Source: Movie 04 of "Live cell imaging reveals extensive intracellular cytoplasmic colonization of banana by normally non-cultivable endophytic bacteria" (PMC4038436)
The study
The authors use live microscopy of fresh, unfixed banana tissue, callus, cell suspensions and protoplasts, with several stains, to ask what the very small particles seen inside the cells are.

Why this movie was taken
It belongs to the vital-staining part. Leaf sheaths of banana cv. Grand Naine shoots were soaked in buffered 2,3,5-triphenyl tetrazolium chloride (TTC) with malic acid, rinsed, cut by razor blade into sections about 50-100 µm thick, rinsed again and mounted in sterile water. Soaking was 1-5 days in the study; the time for this sample is not given. TTC is colourless and turns pink or red where live cells reduce it; the authors use it as a vital stain for bacteria. Single bright-field colour view, ×100 objective, no fluorescence. It is an x-y-z-t scan, so focus is moved through the section during filming and objects may blur or sharpen for that reason. The printed clock runs from 00:00:09 to 00:00:27, apparently in seconds. No scale bar.

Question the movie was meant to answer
After TTC treatment, what in the tissue is coloured, where is it, and does anything coloured or uncoloured move?

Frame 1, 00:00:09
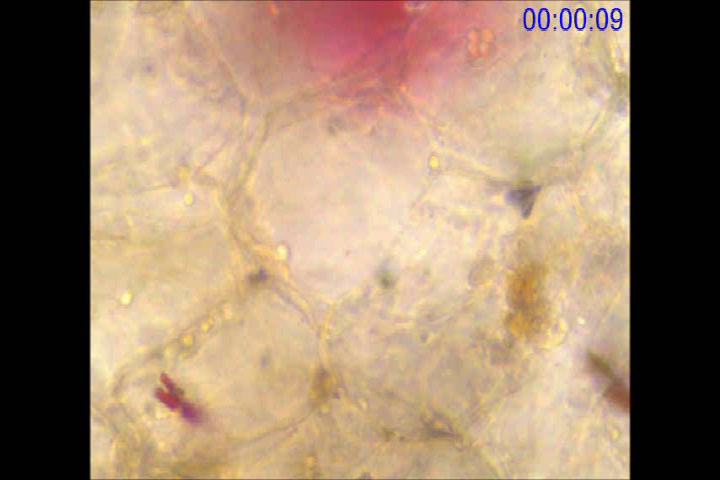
This is living ground tissue of a banana leaf sheath: large, thin-walled cells that are probably parenchyma, each normally a thin film of streaming cytoplasm pressed against the wall by a big central vacuole. The clear cell interiors and the small bodies lined up along the walls fit that layout. Some of the refractile bodies may be plastids or oil droplets; size and shape alone cannot identify them.

TTC probes reducing metabolism: dehydrogenases and respiratory electron transport convert the soluble, colourless salt into insoluble formazan. Bacteria can do this (PMC3366950), but so can plant mitochondria (PMC7940608), so formazan marks reduction without naming who did it.

Reduction has already happened here, and unevenly. One cell holds a bundle of short, strongly coloured rods, probably formazan crystals given their straight, needle-like form, while a large diffuse stained mass lies over neighbouring cells, out of focus. A small cluster of rounded bodies beside that mass looks tinted, though overlying colour could cause this. Another dark, red-brown mass lies out of focus beyond the granular brownish aggregate and could be a further formazan deposit. Most wall-side particles and the cell interiors remain essentially uncoloured. The brownish aggregate itself absorbs mainly blue light, unlike the stained mass, so it is probably a different material, perhaps oxidised phenolics, which banana tissue is rich in, or clumped plastids. The dark triangle at a cell junction is probably an intercellular space, although earlier work on shoot-tip leaf sheaths of this cultivar saw no obvious ones (PMC4455319). Whether any particle moves cannot be judged from one frame.

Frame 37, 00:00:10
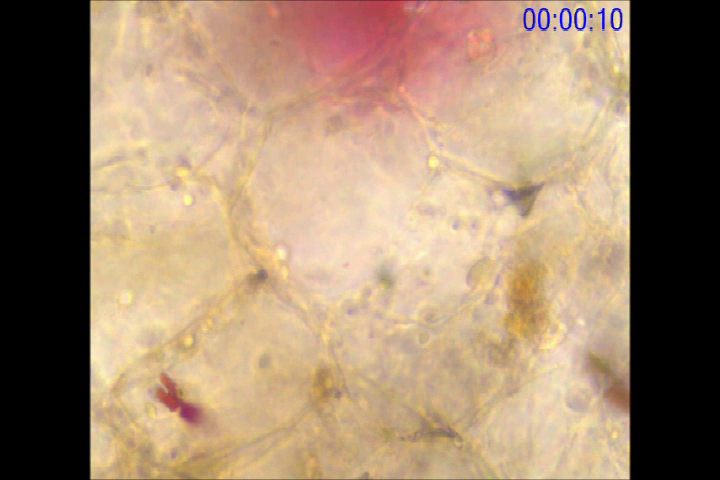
The cells show no new TTC reduction over this second. The formazan rods keep their place and shape, as expected of insoluble crystals, and the stained mass neither spreads nor deepens. What changes is mainly the level viewed: as focus moves, the cell beside the large clear one reveals many small round bodies, some paired or ring-like, and a larger oval body. They are probably organelles or droplets in its thin peripheral cytoplasm, though bacteria cannot be excluded. They stay uncoloured, so they have accumulated no visible formazan; that could mean little reduction, poor TTC entry or too little product to see, and does not prove them inert.

One minute, faintly reddish speck inside the large clear cell does travel: it wanders sideways and back while shifting about twice its own width away from the stained mass, and the walls stay put. Brownian jostling in vacuolar fluid, with some drift or settling, is the simplest guess; weak swimming or slow flow cannot be excluded from one particle. The wall-side bodies hold position, so streaming is not evident here.

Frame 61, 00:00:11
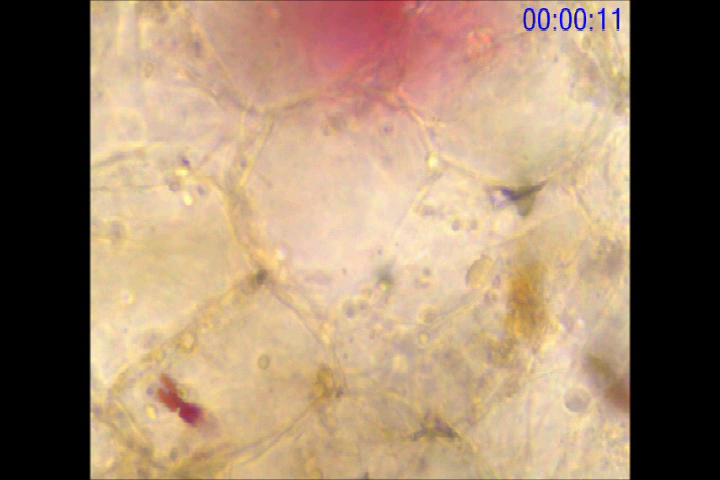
The tissue's reduction pattern holds: the formazan rods and broad stained mass keep their places, and neighbouring round bodies gain no visible colour. A deeper or shallower level comes into view, so newly sharp bodies beside the walls are not newly made.

At this level a thin wall separates the large clear cell from its granular neighbour, placing the paired bodies and most of the granules in that neighbour. They hold their spacing, so neither streaming nor swimming is evident among them. The brownish aggregate now shows fine, roughly parallel streaks. It may therefore be a bundle of needles, perhaps calcium oxalate raphides coated with phenolics; its strong absorption of blue rather than green light argues against formazan.

The minute speck in the clear cell makes small, partly reversing steps but again ends farther from the stained mass, by a little more than its own width. Such steps still suit Brownian jostling, with a slow drift added. It keeps a faint reddish tint, so it may carry a little formazan, though so small a body is easily tinted by lens colour error.

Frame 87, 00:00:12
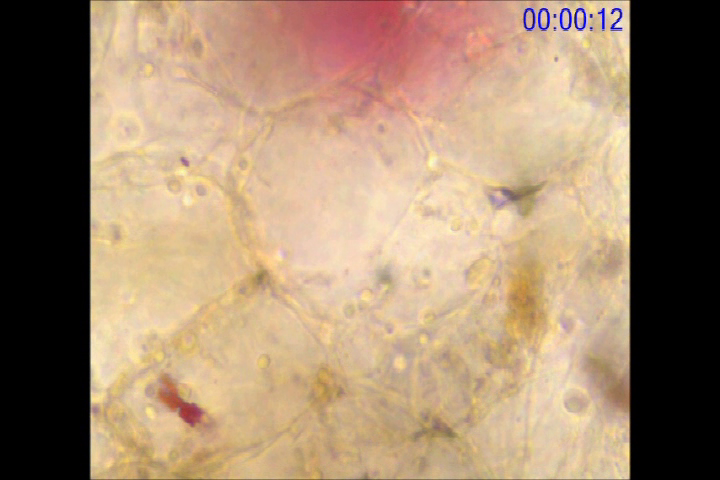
The tissue shows no new TTC reduction or obvious transport this second; the changes fit another focal level being scanned. The paired bodies in the granular cell turn from dark to bright without changing their spacing. That reversal through focus marks them as refractile, denser than the surrounding fluid, as expected of plastids, starch grains or lipid droplets, though bacteria also refract. Their brightness is therefore no sign of metabolic activity.

The lower part of the granular cell now reveals fine lines between its granules, possibly cytoplasmic strands crossing or lining the vacuole, though walls or folds at that depth could look similar. No granule visibly travels along them, so streaming is either too slow to detect here or stopped, perhaps by sectioning or long soaking.

The formazan rods sharpen in place into a rougher, continuous aggregate. A tiny dark body beside the left-hand wall also sharpens without moving; its darkness alone does not show formazan. The speck in the clear cell still only jitters locally.

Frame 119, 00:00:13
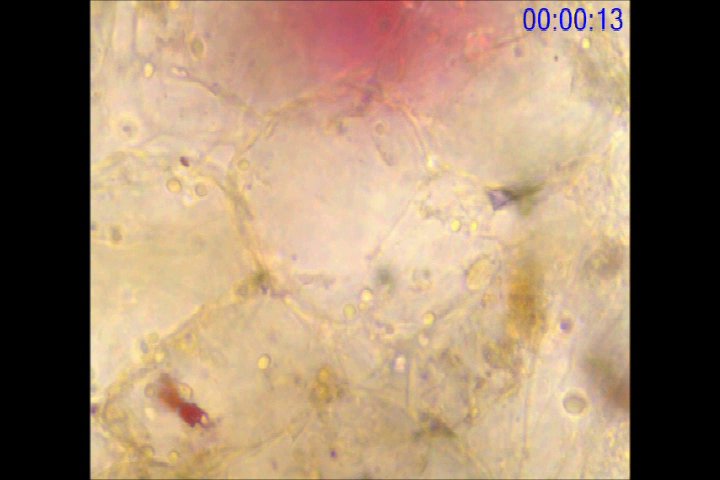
The tissue shows no new TTC reduction or shared stream this second, but the deeper or shallower view helps separate pigment from refraction. Round bodies in several cells, including the paired ones in the granular cell, brighten in place, so they share the refractile, uncoloured character of plastids, starch or lipid, though bacteria are still possible. The tiny body beside the left-hand wall behaves differently: it stays dark and reddish, absorbing green light far more than red, as its round neighbours brighten. That makes absorbing material more likely than a focus effect, perhaps formazan on a reducing particle or a small crystal.

The formazan aggregate keeps its place, its lower end resolving into compact lumps while the other end stays blurred, so it probably slants through the cell. Round bodies touching it remain uncoloured, so contact with formazan has not visibly stained them. Small dark bodies newly sharp in other cells do not travel. The minute speck in the clear cell drifts on by about its own width, away from the stained mass, while these neighbours stay fixed.

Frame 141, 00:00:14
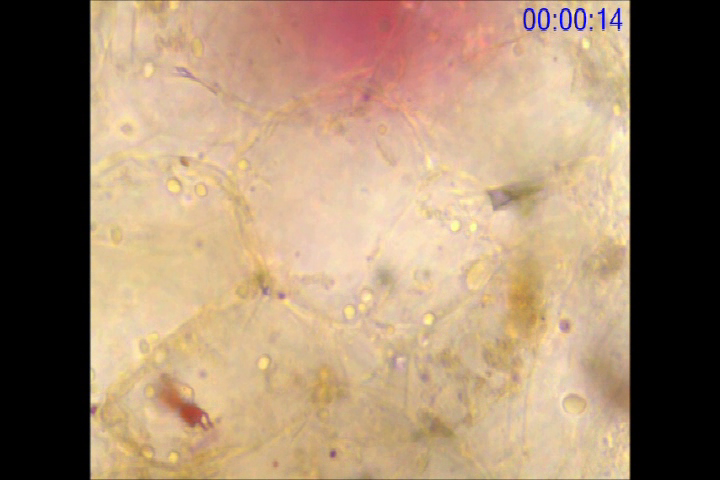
The tissue still shows no new TTC reduction or shared stream; this second mostly adds depth to where coloured material lies. The formazan aggregate's lower end now resolves into short, partly curved prongs, with a faint pinkish extension beyond it. That suits a clump of crystals growing out from a compact core better than the wholly straight rods I first described, although what seeded it is unknown.

Separate minute bodies sharpen: dark ones along the wall near the cell junction, and two reddish ones in the lower tissue. The larger of these two is fixed. The smaller, paler one shifts slightly back and forth, so it may be loose in the cell. Both are good candidates for small formazan deposits, on an organelle, a bacterium or free in the cell, while the dark wall-side ones could be refractile. The larger round bodies brighten further without taking up colour. The body beside the left-hand wall looks brownish and paler as it leaves focus, but still absorbs more green than red light, so the change does not count against formazan there. The speck in the clear cell only jitters.

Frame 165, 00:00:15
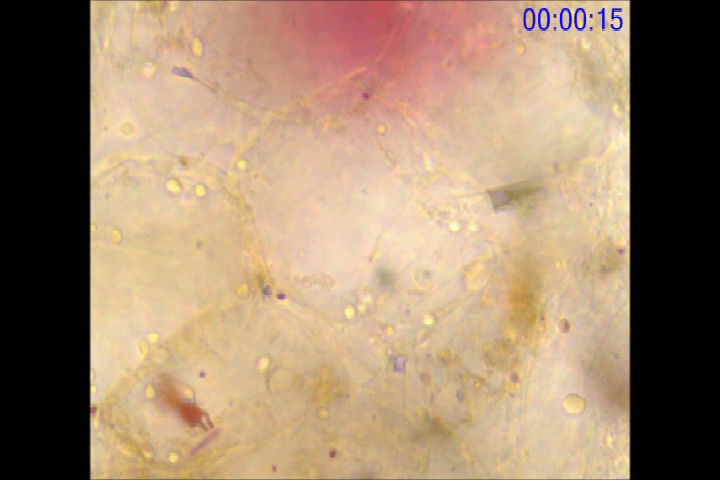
The tissue adds no visible formazan this second, but the new level reveals reduction product in more than one form. The pinkish extension I described beyond the prongs resolves into a separate, straight-sided rod beside the aggregate, probably another formazan crystal. A small angular body below the large clear cell also sharpens; its squarish outline suggests a crystal, perhaps calcium oxalate, and it absorbs red and green about equally, so its weak tint is probably optical fringing.

A rounded body beside the brownish aggregate now shows a reddish rim around a darker core, while a larger round body nearby stays uncoloured at the same level. That contrast makes real pigment likely: perhaps formazan in or on an organelle or a bacterium, or oxidised phenolics. Similar, fainter tinted bodies lie among the granules. These hold position as they sharpen. The smaller reddish body in the lower tissue does not: it shifts by most of its own length while its larger reddish neighbour stays fixed. It is therefore a loose body that probably carries formazan, jostled by Brownian motion or perhaps weakly motile. The jittering speck in the clear cell can no longer be followed, probably because it left focus.

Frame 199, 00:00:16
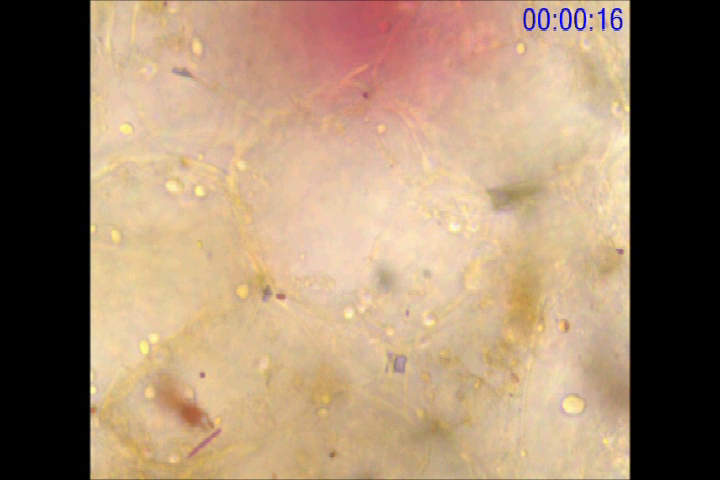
The tissue still shows no new reduction, but the next level sharpens the evidence for where product sits. The separate rod beside the formazan aggregate comes into clear focus as one straight, evenly pink needle while the aggregate's prongs blur, so the two lie at different depths. Its slender form supports a formazan crystal rather than a stained cell; in E. coli, TTC product instead collects as a compact granule inside the cell (PMC3366950).

The main movement is in the lower tissue, where the smaller reddish body shifts again by about its own length, onward in the same direction, and begins to leave focus. Its fixed reddish neighbour rules out tissue drift. The path is not straight, so Brownian drift remains the simplest reading, with weak motility possible.

The rounded body beside the brownish aggregate now appears coloured mainly along one side, so its rim is less complete than I described, though refraction may exaggerate the asymmetry. One small dark body at the cell junction turns reddish-brown through focus, making pigment there more plausible. The squarish body gains a narrow angular neighbour, strengthening the crystal reading. A minute dark particle above them sharpens and stays put.

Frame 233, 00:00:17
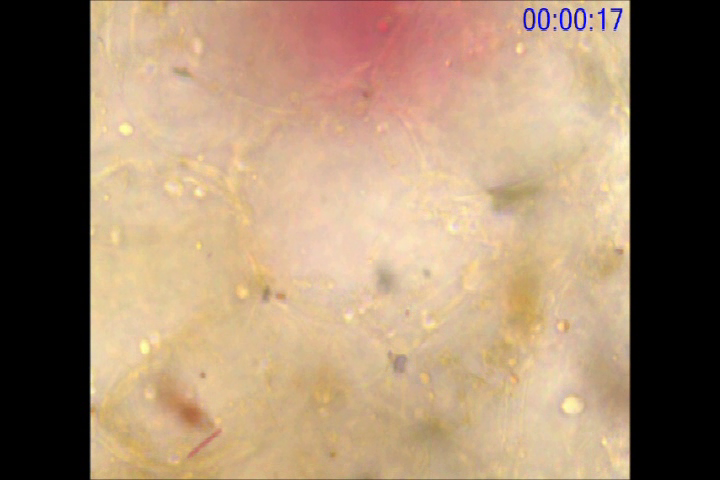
The tissue shows no new reduction this second, but the focal change tests which tints are real pigment. The straight needle stays strongly coloured and turns from purplish to clearer red, as formazan should. The small body at the cell junction also keeps a warm tint and absorbs green light about twice as strongly as red, so it probably holds formazan, whereas its greyish neighbour absorbs both about equally. A tiny round body in the cell that holds the aggregate fades from dark red to brownish as it blurs. It too keeps absorbing green more than red, so the fading is a loss of focus rather than evidence against pigment.

Within the large stained mass, a small round red body becomes more distinct, and another reddish speck sharpens at its margin. The mass may therefore contain discrete formazan-bearing particles, perhaps organelles or bacteria, although uncoloured droplets seen through stained material could look similar. These bodies hold their positions; the loose reddish body in the lower tissue has passed out of view.

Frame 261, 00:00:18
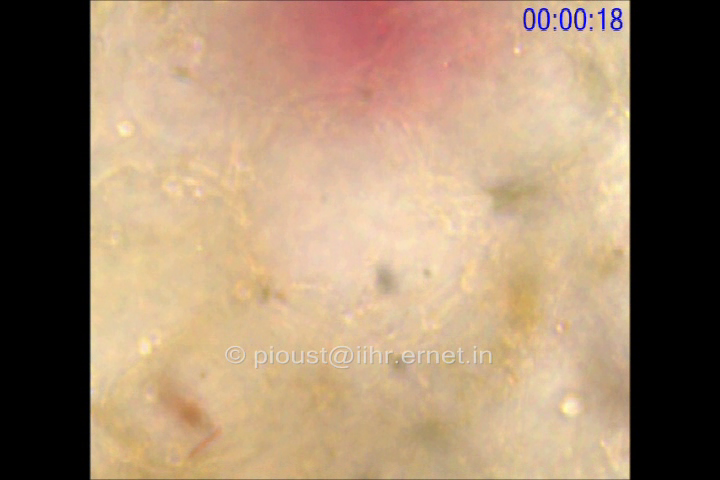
The tissue shows no new TTC reduction or directed transport this second. Most cells pass out of focus together, so the fading bodies have not lost product or dissolved. The large stained mass stays deeply red and the needle keeps a paler, orange-pink tint as it blurs, both consistent with absorbing formazan. The aggregate beside the needle now looks rustier than either, so it may combine formazan with oxidised phenolics, although thickness and depth also alter its hue.

The smaller candidates fade further: the body at the cell junction loses most of its warm tint, and the rounded one beside the brownish aggregate dims to a pale body with a faint pinkish trace. Blur spreads the absorption of so small a particle over a wide area, so this loss is expected whether or not formazan is present and does not weaken the case for it. The red body inside the stained mass also blurs, leaving its identity open.

A small dark body low in the clear cell sharpens slightly in place, and a faint speck appears higher up. It could be the earlier jittering particle returning to focus, but nothing links the two.

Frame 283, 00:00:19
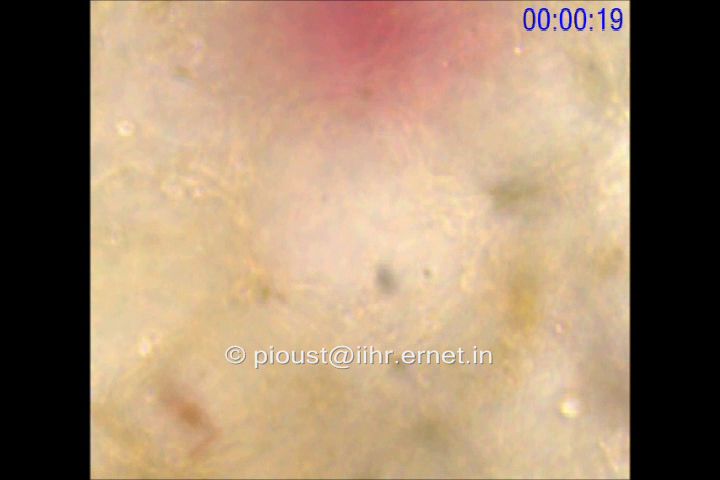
The tissue shows no new TTC reduction or directed transport this second. That is expected: the formazan built up during soaking and the section was then rinsed, so little substrate should remain. The stained mass looks slightly fuller and smoother while the needle and its aggregate blur and pale together, which fits a further small focus shift rather than product being made in one place and lost in another.

The brownish aggregate beside the clear cell stays yellow-brown even when blurred, so it does absorb light, but without the pink of the stained mass. That favours oxidised phenolics, perhaps coating crystals, over the formazan deposit I offered earlier, though thin or blurred formazan can also look orange.

Inside the clear cell, the small dark body and the fainter speck above it both hold position. The speck's stillness gives no support for its being the earlier jittering particle, and neither body shows swimming or streaming.

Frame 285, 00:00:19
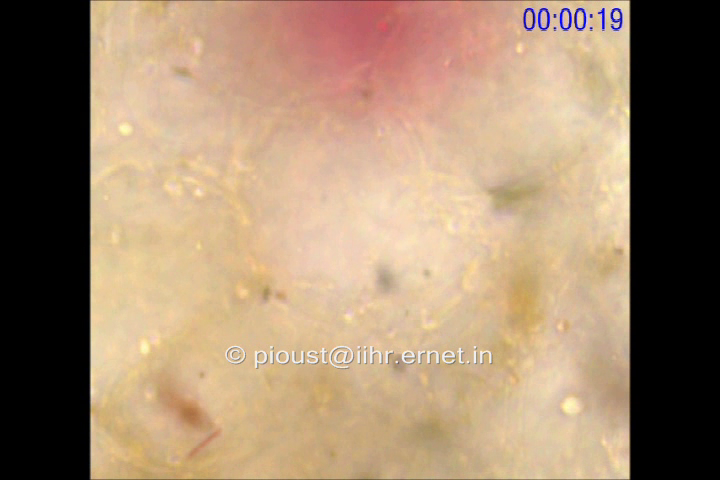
The tissue shows no new TTC reduction within this instant; many bodies sharpen together and abruptly, as focus jumps back to a level already seen about a second earlier, while the stained mass keeps its extent. The return is informative because product reappears where it was. The straight needle is again clear and pinkish red beside its still-blurred, rusty aggregate, as expected of an insoluble formazan crystal. Inside the stained mass, a minute body again resolves as a red point more intense than its surroundings, which strengthens the case for a discrete formazan-bearing particle, though a plastid, mitochondrial cluster, bacterium or crystal could each look like this.

The rounded body beside the brownish aggregate regains its warm, reddish-brown tint, so real pigment remains plausible alongside refraction. At the clear cell's lower left edge, a dark body and a reddish-brown neighbour separate cleanly, showing that adjacent particles differ in pigment or optical density. The large round bodies stay uncoloured. None of these bodies visibly travels, so swimming and streaming remain unsupported.

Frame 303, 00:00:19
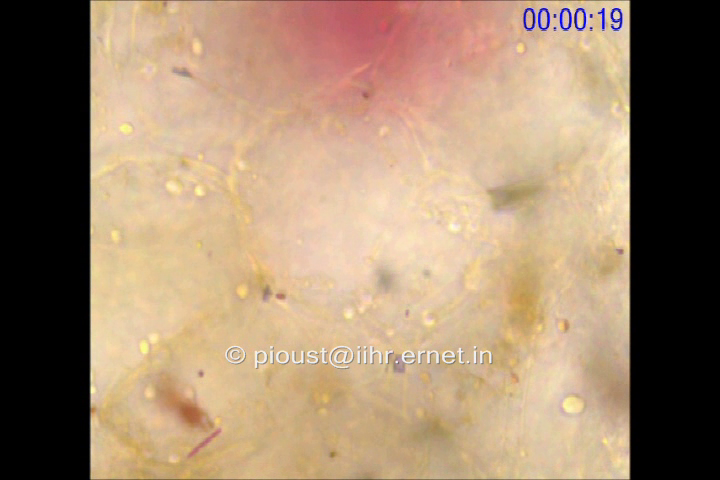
The tissue still forms no visible new formazan and moves nothing in a directed way; a further focal shift, abrupt at the end, brings walls and small bodies into view together. Thin cell walls sharpen across the margin of the stained mass while the mass itself stays diffuse. Much of its product therefore probably lies at another depth, and the walls' pink tinge may be stain seen through them rather than formazan bound to them.

The formazan needle turns from orange-red to magenta as it sharpens, so focus alone shifts the hue of one pigment. That weakens my earlier use of the still-blurred aggregate's rusty colour as a sign of mixed phenolics. The reddish-brown body at the clear cell's lower edge becomes a compact, dark red particle beside its greyish neighbour, making real pigment there likelier: formazan on a bacterium or organelle, a small crystal, or oxidised phenolics. Nearby round bodies turn bright and yellowish without reddening, as refractile plastids or lipid droplets could.

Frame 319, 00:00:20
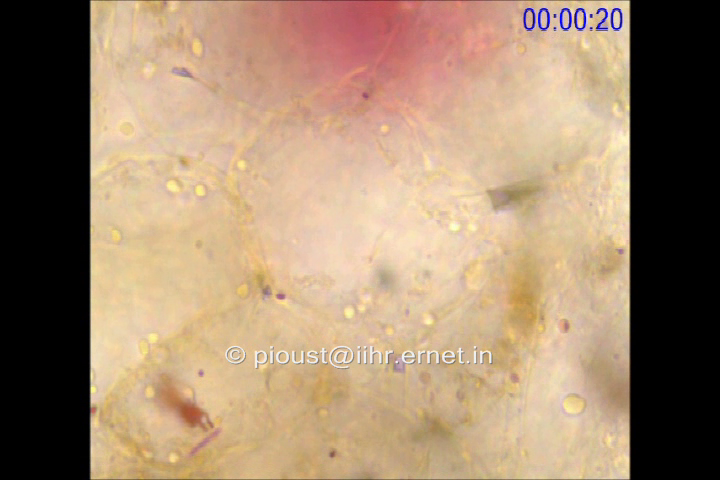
The tissue shows no visible new TTC reduction or directed transport; another focal shift clarifies how pigment is distributed within individual bodies. The rounded body beside the brownish aggregate changes from coloured on one side to pinkish red across most of its width. My one-sided-deposit reading now looks wrong: pigment probably fills or coats it, as formazan in or on a plastid, droplet or bacterium could. A smaller body below it also reddens, while many round bodies stay yellowish, so pigment is selective.

The particles at the clear cell's lower edge and the stained mass's margin turn magenta-purple, resembling the needle's earlier hue. However, the squarish crystal-like body also turns violet, so purple alone does not identify formazan. The aggregate's prongs sharpen and redden, supporting formazan there.

The dark triangle at the junction gains a fine, straight projection, making a crystal bundle, perhaps raphides, a real alternative to my intercellular-space reading.

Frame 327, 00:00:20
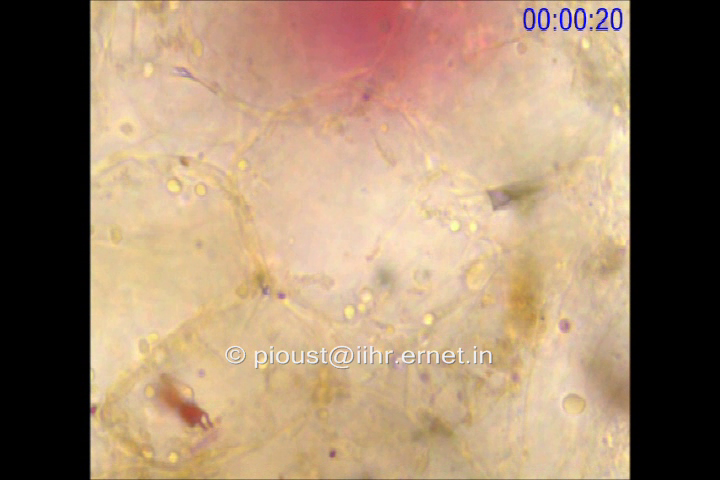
The tissue shows no visible new TTC reduction or directed transport; the focal shift now reveals how the cells meet. The walls around the large clear cell sharpen into continuous strands. One strand in the upper left tissue ends in a forked, angular violet outline, and the greyish body at the clear cell's lower left corner, where walls converge, also becomes angular. Both absorb red and green light almost equally, so they could be small intercellular spaces left where parenchyma walls part, with refraction rather than formazan darkening their edges. The dark triangle's fine projection now blends into a pale, wall-like line, so my crystal-bundle alternative loses support, though it is not excluded.

The rounded body beside the brownish aggregate turns from red to violet yet stays dark, while the large uncoloured body nearby fades to a pale disc. Its hue shifts with focus, but it still absorbs green light most, unlike the angular outlines, which favours formazan without proving it. The particle beside the left-hand cell's wall becomes reddish-brown in place and absorbs in the same green-weighted way.

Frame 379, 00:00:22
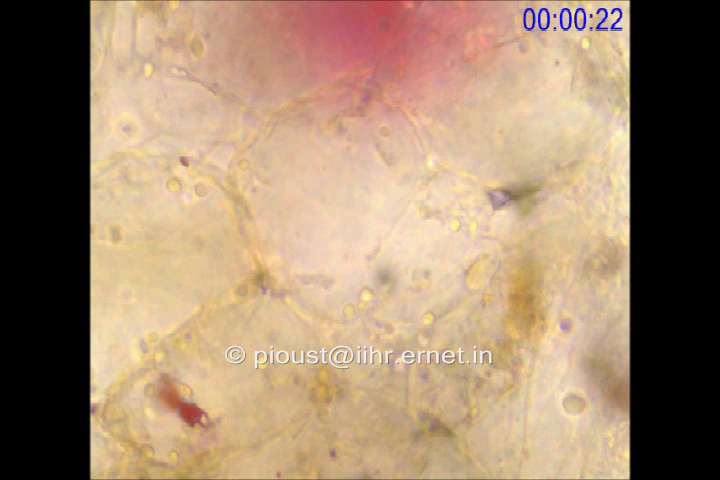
The tissue shows no visible new TTC reduction, but loose minute bodies now move as focus settles. In the clear cell a faint, slightly reddish speck moves more than its own width toward the stained mass and then comes back, a reversal that suits Brownian jostling. In the lower tissue a small reddish body is also back in view and shifts while a fixed reddish neighbour does not.

The large clear cell's walls run more continuously, and wall lines approach the dark triangle from both sides, which favours my original intercellular-space reading over a crystal bundle. The brownish aggregate resolves at its lower end into rounded, orange-brown granules. Clumped plastids or droplets carrying oxidised phenolics would fit this better than the raphide bundle I suggested from its streaks, though crystals could still lie at another depth.

The formazan aggregate keeps its deep red as its core sharpens and the nearby needle fades out of focus. The particle by the left-hand cell's wall stays dark reddish-brown as it sharpens, so pigment there is likelier. The rounded body beside the brownish aggregate shows a violet centre within a pale halo, as it did at this level on the way down, so refraction shapes its outline here without removing the case for pigment.

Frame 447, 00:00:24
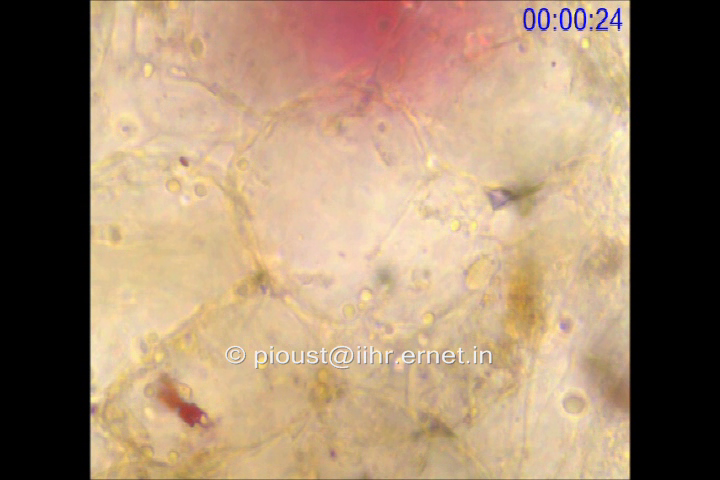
The tissue forms no visible new formazan, but several minute bodies inside the cells move while the walls and formazan aggregate hold their places. In the upper part of the large clear cell, a rounded body shifts toward the stained mass, falls partway back, then shifts slightly again, ending less than its own width from its start. In the neighbouring cell beyond the upper wall, a minute dark speck drifts a short way, and a speck lower in the clear cell wanders by about its own width. A small reddish body in the lower tissue also moves before it leaves view.

Their steps are small and reversing, and for the three that can be followed the squared displacement grows roughly in proportion to time, as for Brownian jostling in vacuolar fluid or loose cytoplasm. Streaming should carry neighbours along a shared path, and swimming should give longer runs; neither is seen, though weak motility remains possible. Motion alone therefore cannot identify these bodies as living bacteria.

The lower speck darkens to a clear reddish tint, and the body in the lower tissue is reddish too, so some loose bodies probably carry formazan. The rounded body and the upper speck do not turn clearly red.

